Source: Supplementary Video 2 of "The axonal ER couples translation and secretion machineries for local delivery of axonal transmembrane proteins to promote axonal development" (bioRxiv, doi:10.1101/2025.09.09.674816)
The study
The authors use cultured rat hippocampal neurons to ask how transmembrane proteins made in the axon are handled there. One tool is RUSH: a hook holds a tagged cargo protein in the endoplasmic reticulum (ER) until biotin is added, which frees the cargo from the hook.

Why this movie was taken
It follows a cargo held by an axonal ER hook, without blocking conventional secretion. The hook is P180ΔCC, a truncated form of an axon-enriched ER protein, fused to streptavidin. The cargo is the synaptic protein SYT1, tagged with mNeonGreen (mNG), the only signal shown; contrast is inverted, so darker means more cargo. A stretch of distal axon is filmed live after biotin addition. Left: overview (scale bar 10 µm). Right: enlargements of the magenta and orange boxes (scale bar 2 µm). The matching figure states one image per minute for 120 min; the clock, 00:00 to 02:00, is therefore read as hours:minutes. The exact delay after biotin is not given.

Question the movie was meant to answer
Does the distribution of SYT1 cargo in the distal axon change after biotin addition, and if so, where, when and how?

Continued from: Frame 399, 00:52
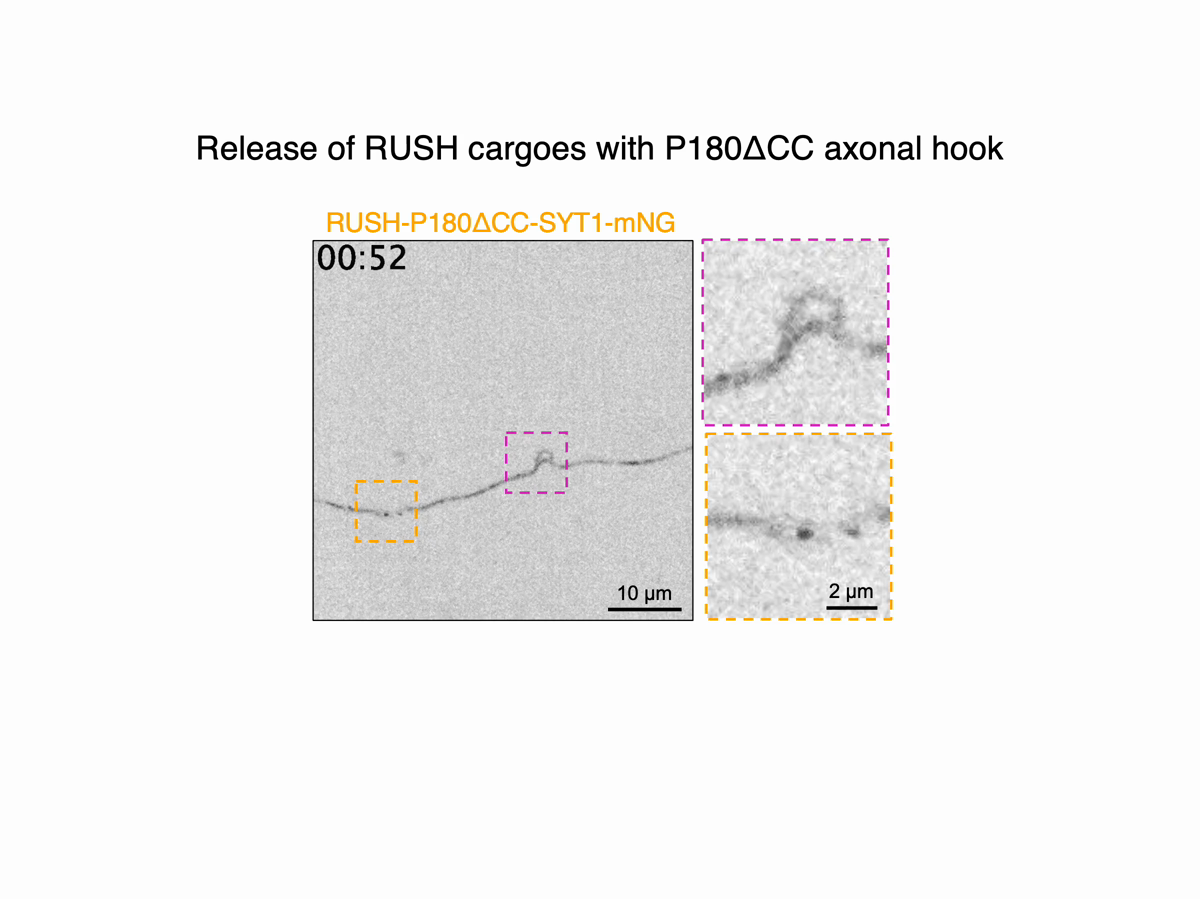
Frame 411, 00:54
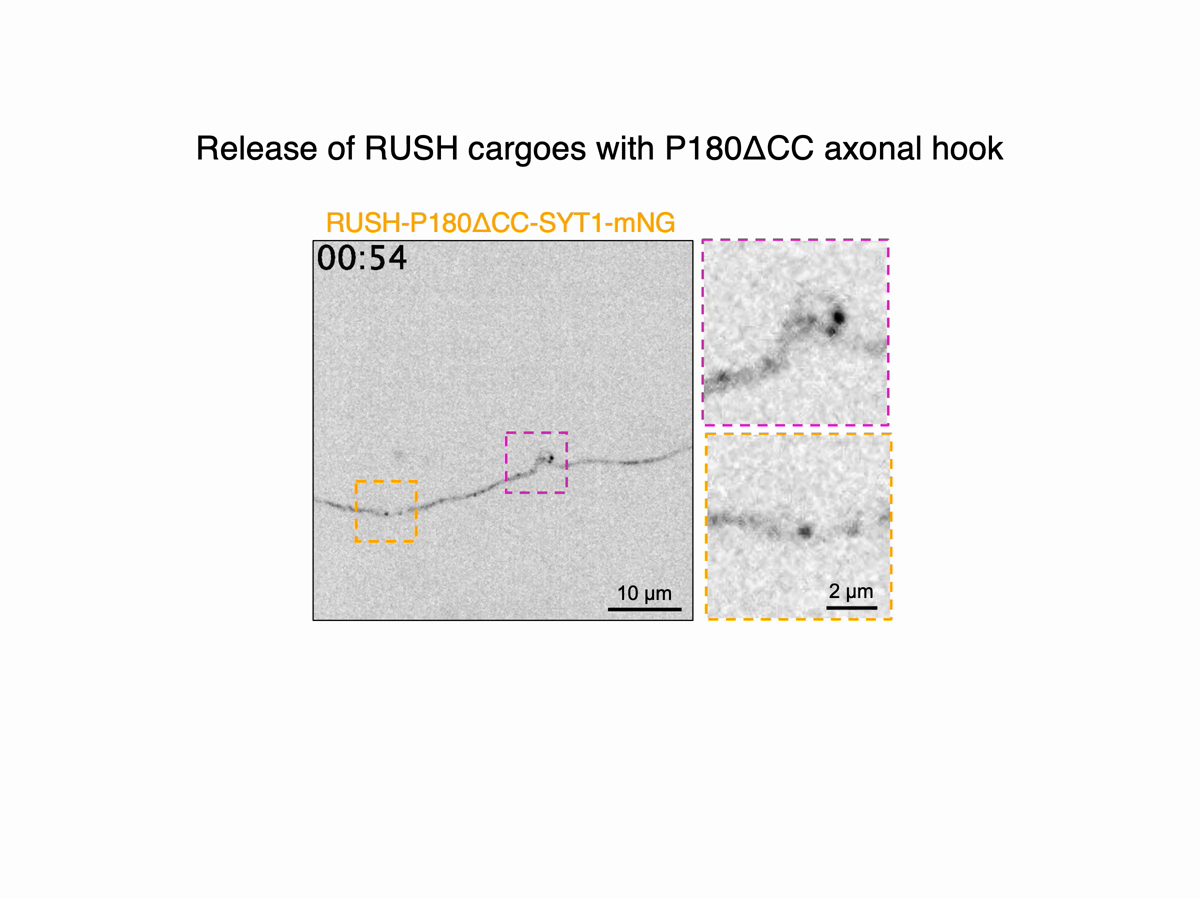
SYT1 clustering now spreads along the axon: within these two minutes cargo condenses at the loop, on the axon leading to it and in the stretch between bend and loop. At the loop, a dense punctum appears on the far side within one imaging interval, at 00:53, while the outer arch is still visible; by 00:54 smaller spots sit beside it and at the base, and the arch has faded. The axon leading in breaks into regular beads, and two spots emerge about 10 µm before the loop. Counting from the bend, the affected length is already over 20 µm.

Together the loop and its spots hold only slightly more signal than the filled loop did, so most of the cargo in the spots can come from the loop itself rather than from an arriving carrier. Near-simultaneous beading at several fixed sites fits constriction or fragmentation of the ER, or beading of the whole neurite, at least as well as cargo gathering at separate exit sites. At the bend, the main punctum stays in place while its smaller neighbour weakens, so it is not a one-frame event. Departure from the ER is not shown.

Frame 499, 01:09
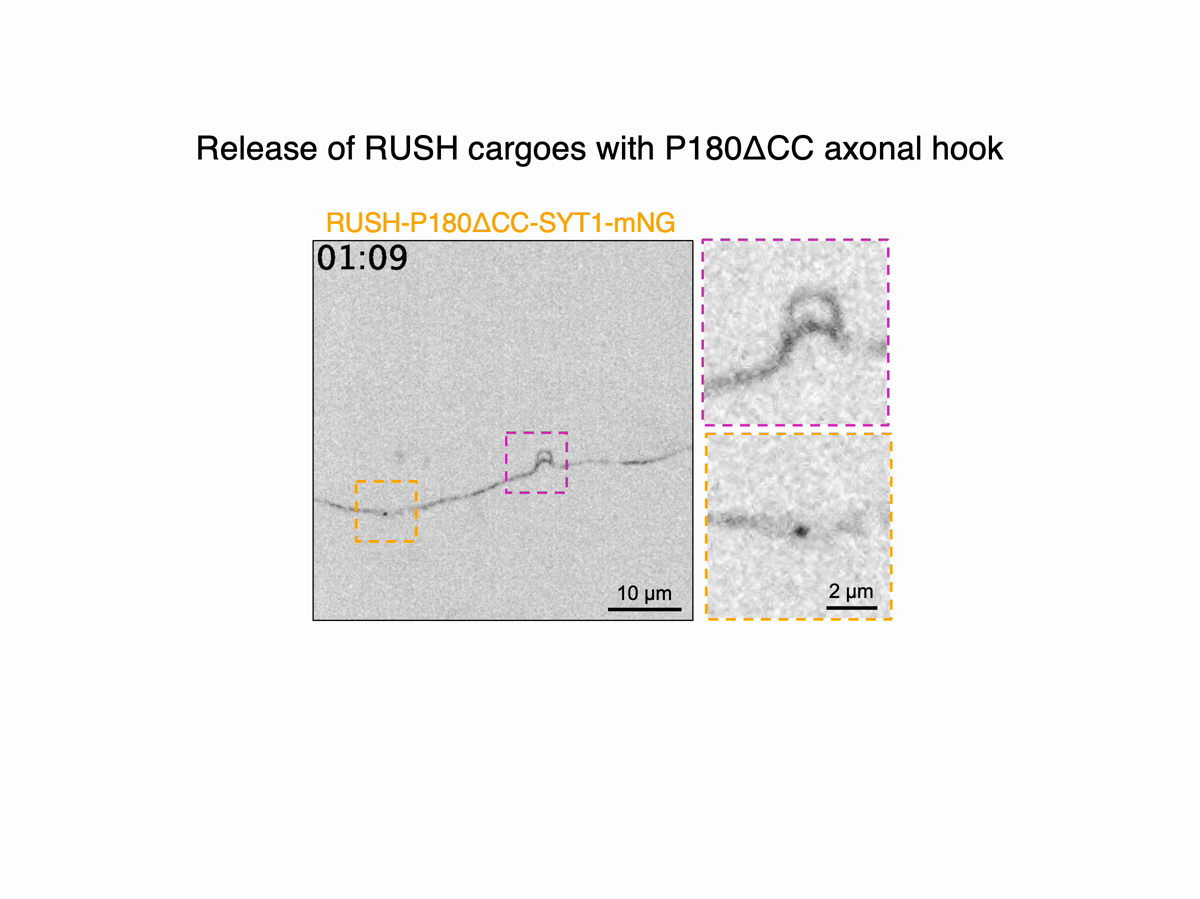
The axonal ER undoes most of its clustering: SYT1 cargo gathers into spots along about 40 µm of axon and then returns to a continuous line, leaving only the bend's punctum. Clustering first extends further, with a spot forming at about 00:58-00:59 in the dense stretch some 13 µm beyond the loop. It began at the bend and reached the loop about six minutes later and this stretch about twelve minutes later, although sites in between did not switch on in strict order. Recovery follows: spots on either side of the bend and between bend and loop fade at about 01:01-01:05, and the axon leading to the loop is smooth again by 01:03-01:04. The loop's outer arch, almost gone at 00:55-01:01, refills, and the loop's main punctum and the spot beyond it fade roughly in place by 01:09.

Spots that appear at many fixed sites and dissolve into a refilling line fit transient ER fragmentation or constriction better than committed export. In hippocampal dendrites, glutamate-receptor activation causes just such reversible ER fission, with fusion in some cases within about 20 minutes (PMC2668765); whether calcium or anything similar acted in this axon is a guess. Reversible neurite beading could look similar. My reading of the loop punctum as a probable exit site was therefore too strong.

The bend's main punctum alone persists, at nearly the same place and denser than at 00:52, beside a faint, patchy line. It is the better candidate for stable accumulation, though its compartment is unknown.

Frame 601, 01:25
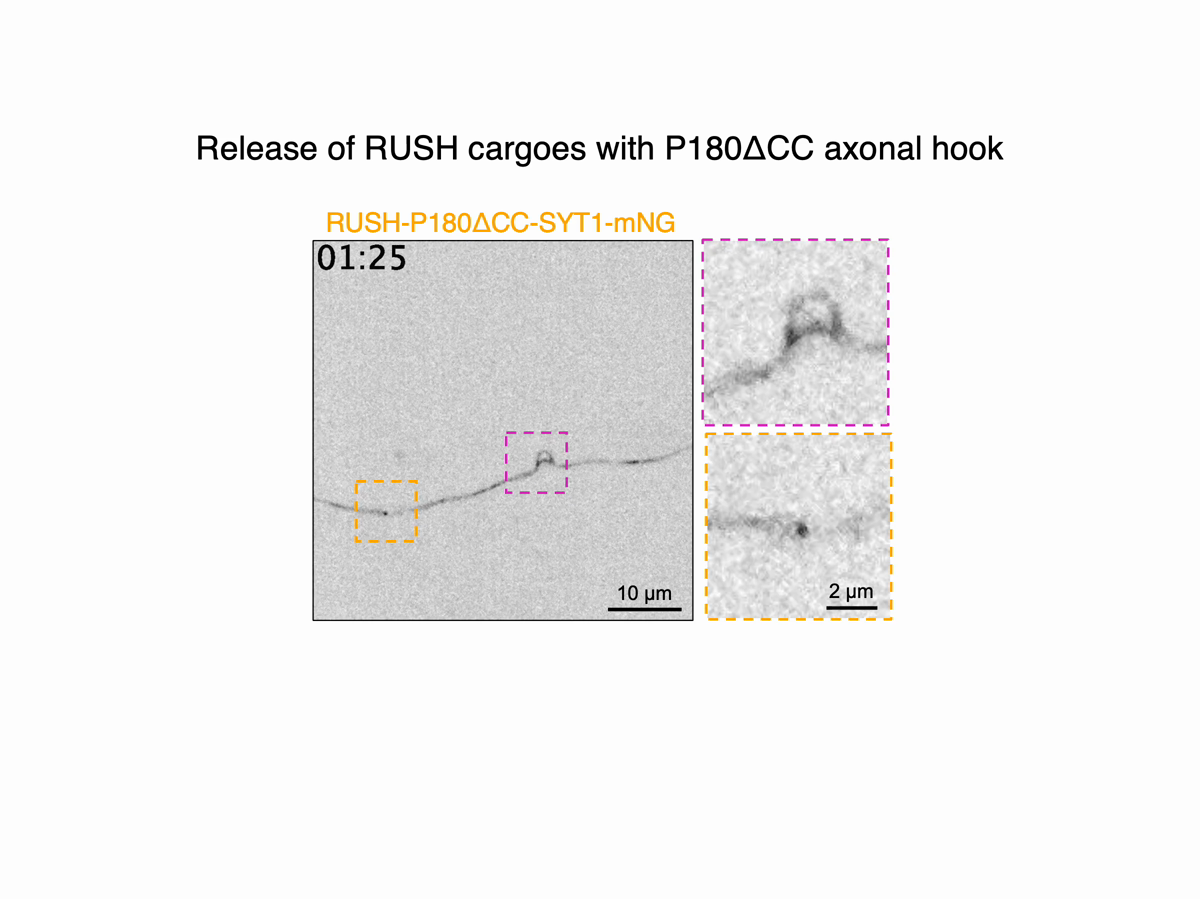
The ER around the loop keeps its recovered network for these 16 minutes while SYT1 cargo slowly becomes denser at its base. Cargo fills the ring and the axon leading to it, with no return to isolated puncta, which supports reading the earlier episode as a transient disruption rather than committed export. The basal corner facing the incoming axon gains gradually, its peak about 30% higher by 01:25 than just after recovery. The squarer ring with two dense corners at 01:25 is thus the latest point of a slow trend, not a sudden new clustering. The elongated dense stretch beyond the loop also begins to darken from about 01:20, though so far only just above noise.

At the bend, the main punctum holds its place, now for about 35 minutes since it stood out at 00:50, beside a faint, patchy line. A carrier in transit would probably have moved, so a fixed compartment is likelier: a stable ER exit site, a parked post-ER or endolysosomal organelle, or a presynaptic vesicle cluster. It looks slightly weaker at the end, within focus and frame noise, so the movie shows neither clear growth nor release of cargo there. Most of the axon still carries ER-like signal.

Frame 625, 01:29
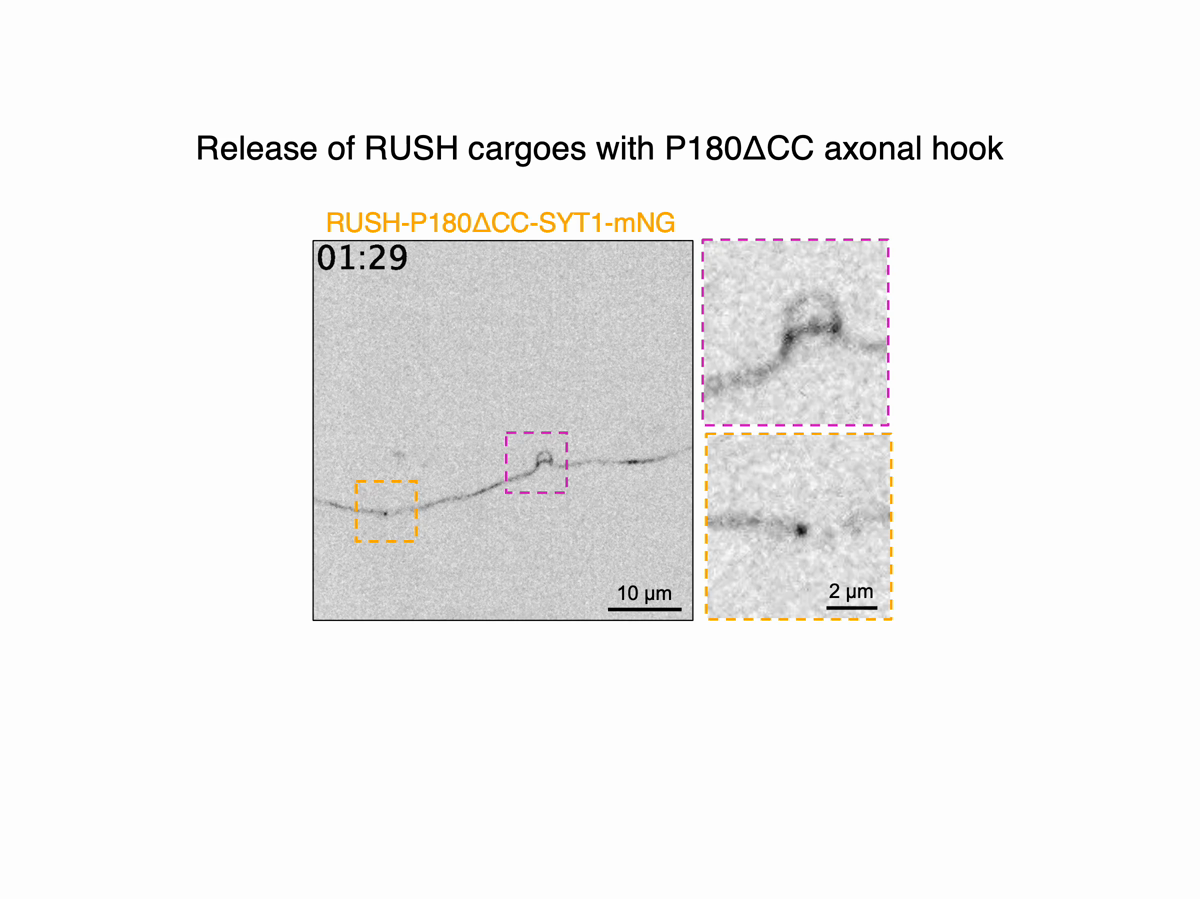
The axonal ER keeps both of its states over these four minutes: a continuous SYT1 network at the loop and a fixed cargo punctum at the bend. The loop goes from squarish back to a rounded arch by 01:27-01:28, which fits ordinary tubule or neurite movement, but its base strand and corners remain the densest part throughout, and the arch stays filled and attached. Cargo is therefore weighted toward the base without breaking into spots. The elongated stretch beyond the loop continues to darken, while the line between it and the loop does not, so cargo is probably collecting there too.

At the bend, the punctum dims slightly and then stands out sharply again at 01:29, in the same place nearly 40 minutes after it formed. The weakening in the last note was therefore probably focus or noise, not cargo leaving. The line just beyond the punctum is at its faintest at 01:29, but it flickers between images, so I would not call this draining into the spot. SYT1 is held stably here, yet one marker cannot say whether in the ER, at an exit site or in a post-ER organelle.

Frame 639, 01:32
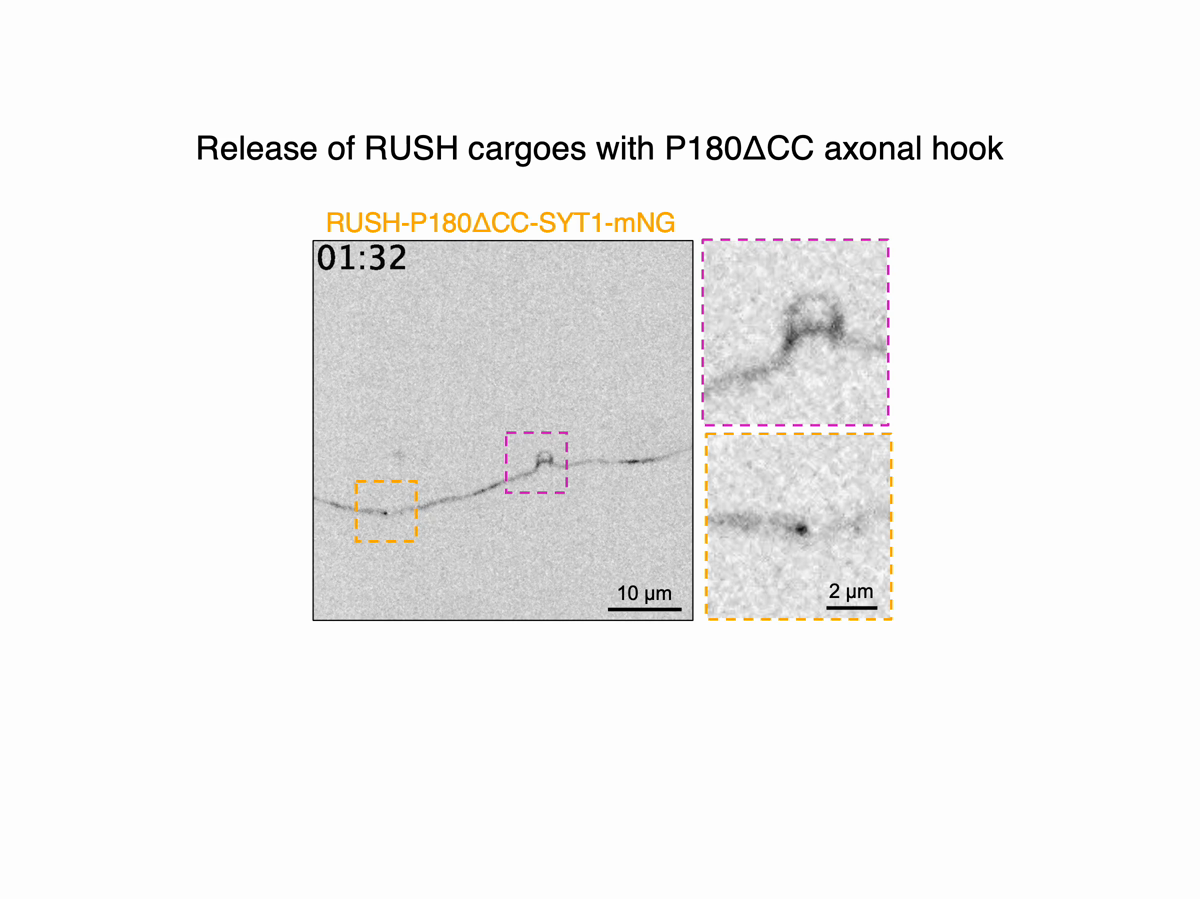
The axonal ER does not visibly change how it holds SYT1 over these three minutes: the network stays filled at the loop, and the punctum at the bend stays put. That punctum has now lasted over 40 minutes. Small ups and downs in its density have no lasting trend, so cargo arrival and loss, if any, are roughly balanced or too slow to see. The faint line just beyond it becomes more traceable around 01:31 and weakens again by 01:32, which supports flicker near background rather than steady draining into the spot.

At the loop, the arch becomes a little squarer, with no isolated spots, and the base strand with its two corners stays denser than the arch in every image. Its shape varies from image to image, but the uneven cargo itself persists. Continuous ER-like signal along most of the axon still argues against bulk local export, but cannot show how much SYT1 remains hooked.

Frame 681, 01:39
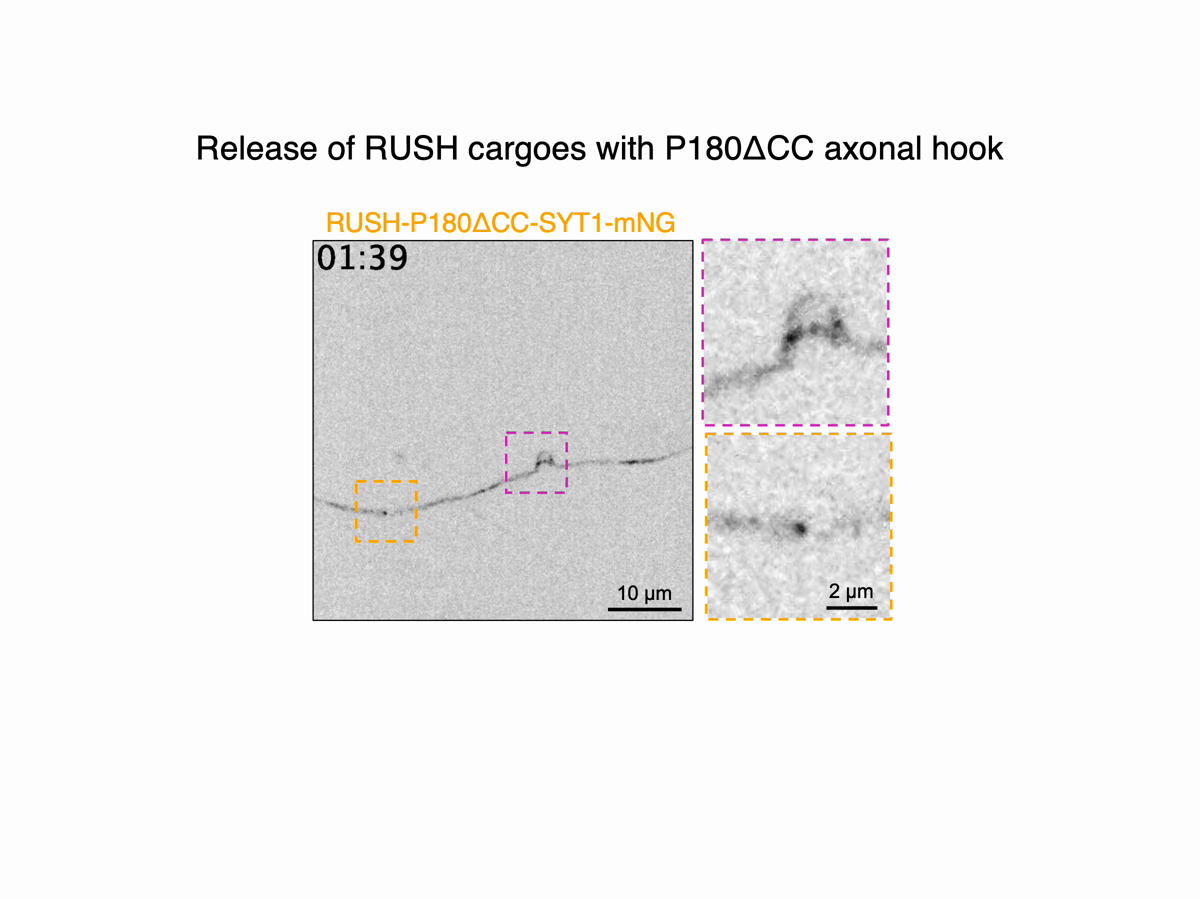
The axonal ER still holds SYT1 in both patterns over these seven minutes, a filled network around the loop and a fixed punctum at the bend, while the loop's base goes on gaining cargo slowly. One basal corner stands out at 01:35, the strand looks more even by 01:37 with the arch well filled, and at 01:39 the base looks beaded while the arch is fainter and ragged. Averaged over these images, the corner facing the incoming axon is now about as dense as at the start of the recording or slightly denser, although the axon leading to it has faded. The clumping at 01:39 could be the first step of another constriction or fragmentation episode like that at 00:54. However, the slow build-up, the traceable arch and the unbroken base fit gradual accumulation in a connected network better.

The elongated stretch beyond the loop stays darker than it was around 01:15. At the bend, the punctum has now held its place for nearly 50 minutes, supporting a stationary compartment over a carrier in transit. The line beside it looks patchier at 01:39, within its usual flicker, so cargo draining into the punctum remains unsupported.

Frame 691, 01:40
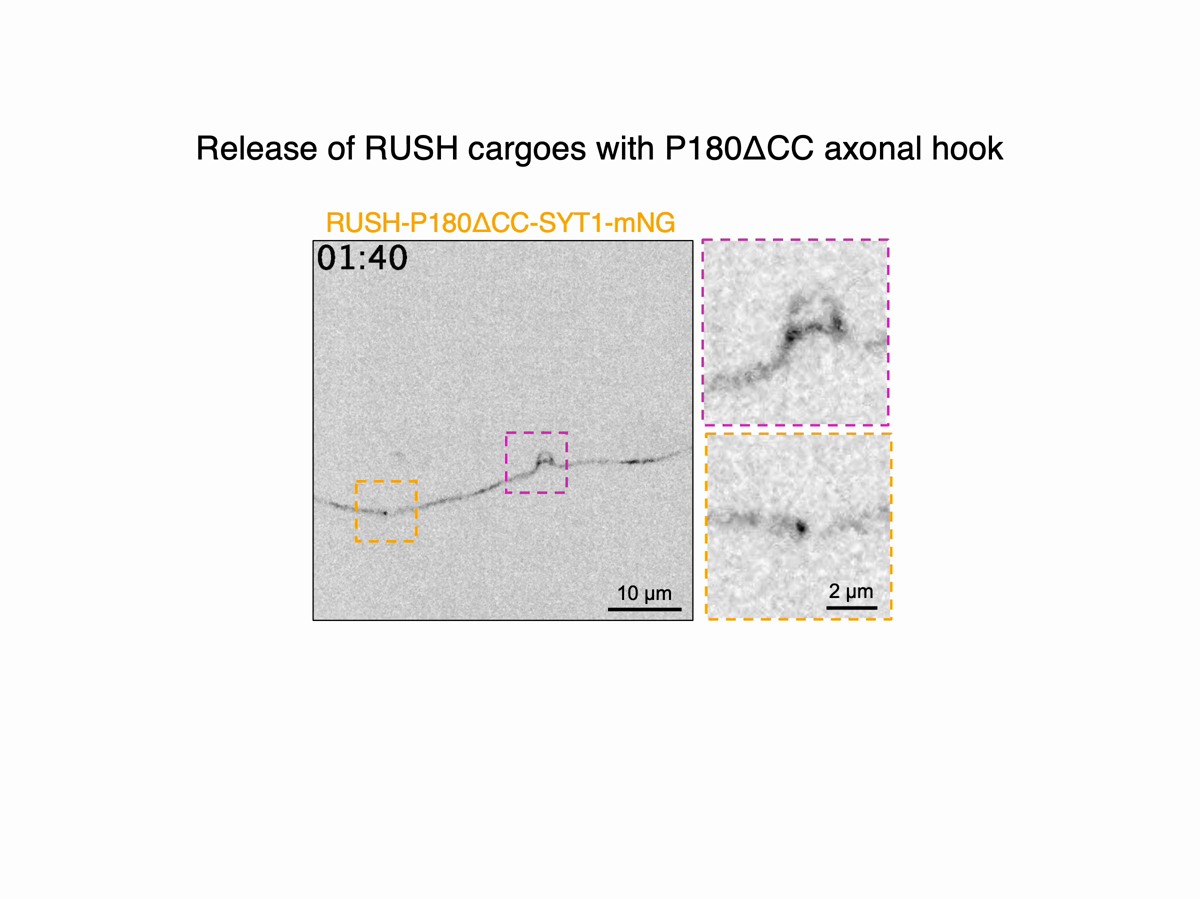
The axonal ER does not clearly change how it holds SYT1 over this single minute. At the loop, the possible new clumping from the last note neither advances nor reverses. Cargo stays densest along the base and at its two corners, but the strand between the corners is unbroken, and the faint, ragged arch can still be followed on both sides. At 00:54, by contrast, a dense punctum formed within about one image as the arch faded. Uneven cargo in a connected network, perhaps where tubules meet or overlap at the corners, therefore still explains this better than fragmentation or export. The stretch leading into the loop straightens from a step to a smoother slope, probably from slight tubule or neurite movement.

At the bend, the punctum keeps its place and density, about 48 minutes after it appeared. The signal just beyond it remains very weak, which could mean a thinned ER segment there, but it is too close to background to show that cargo has moved into the punctum.

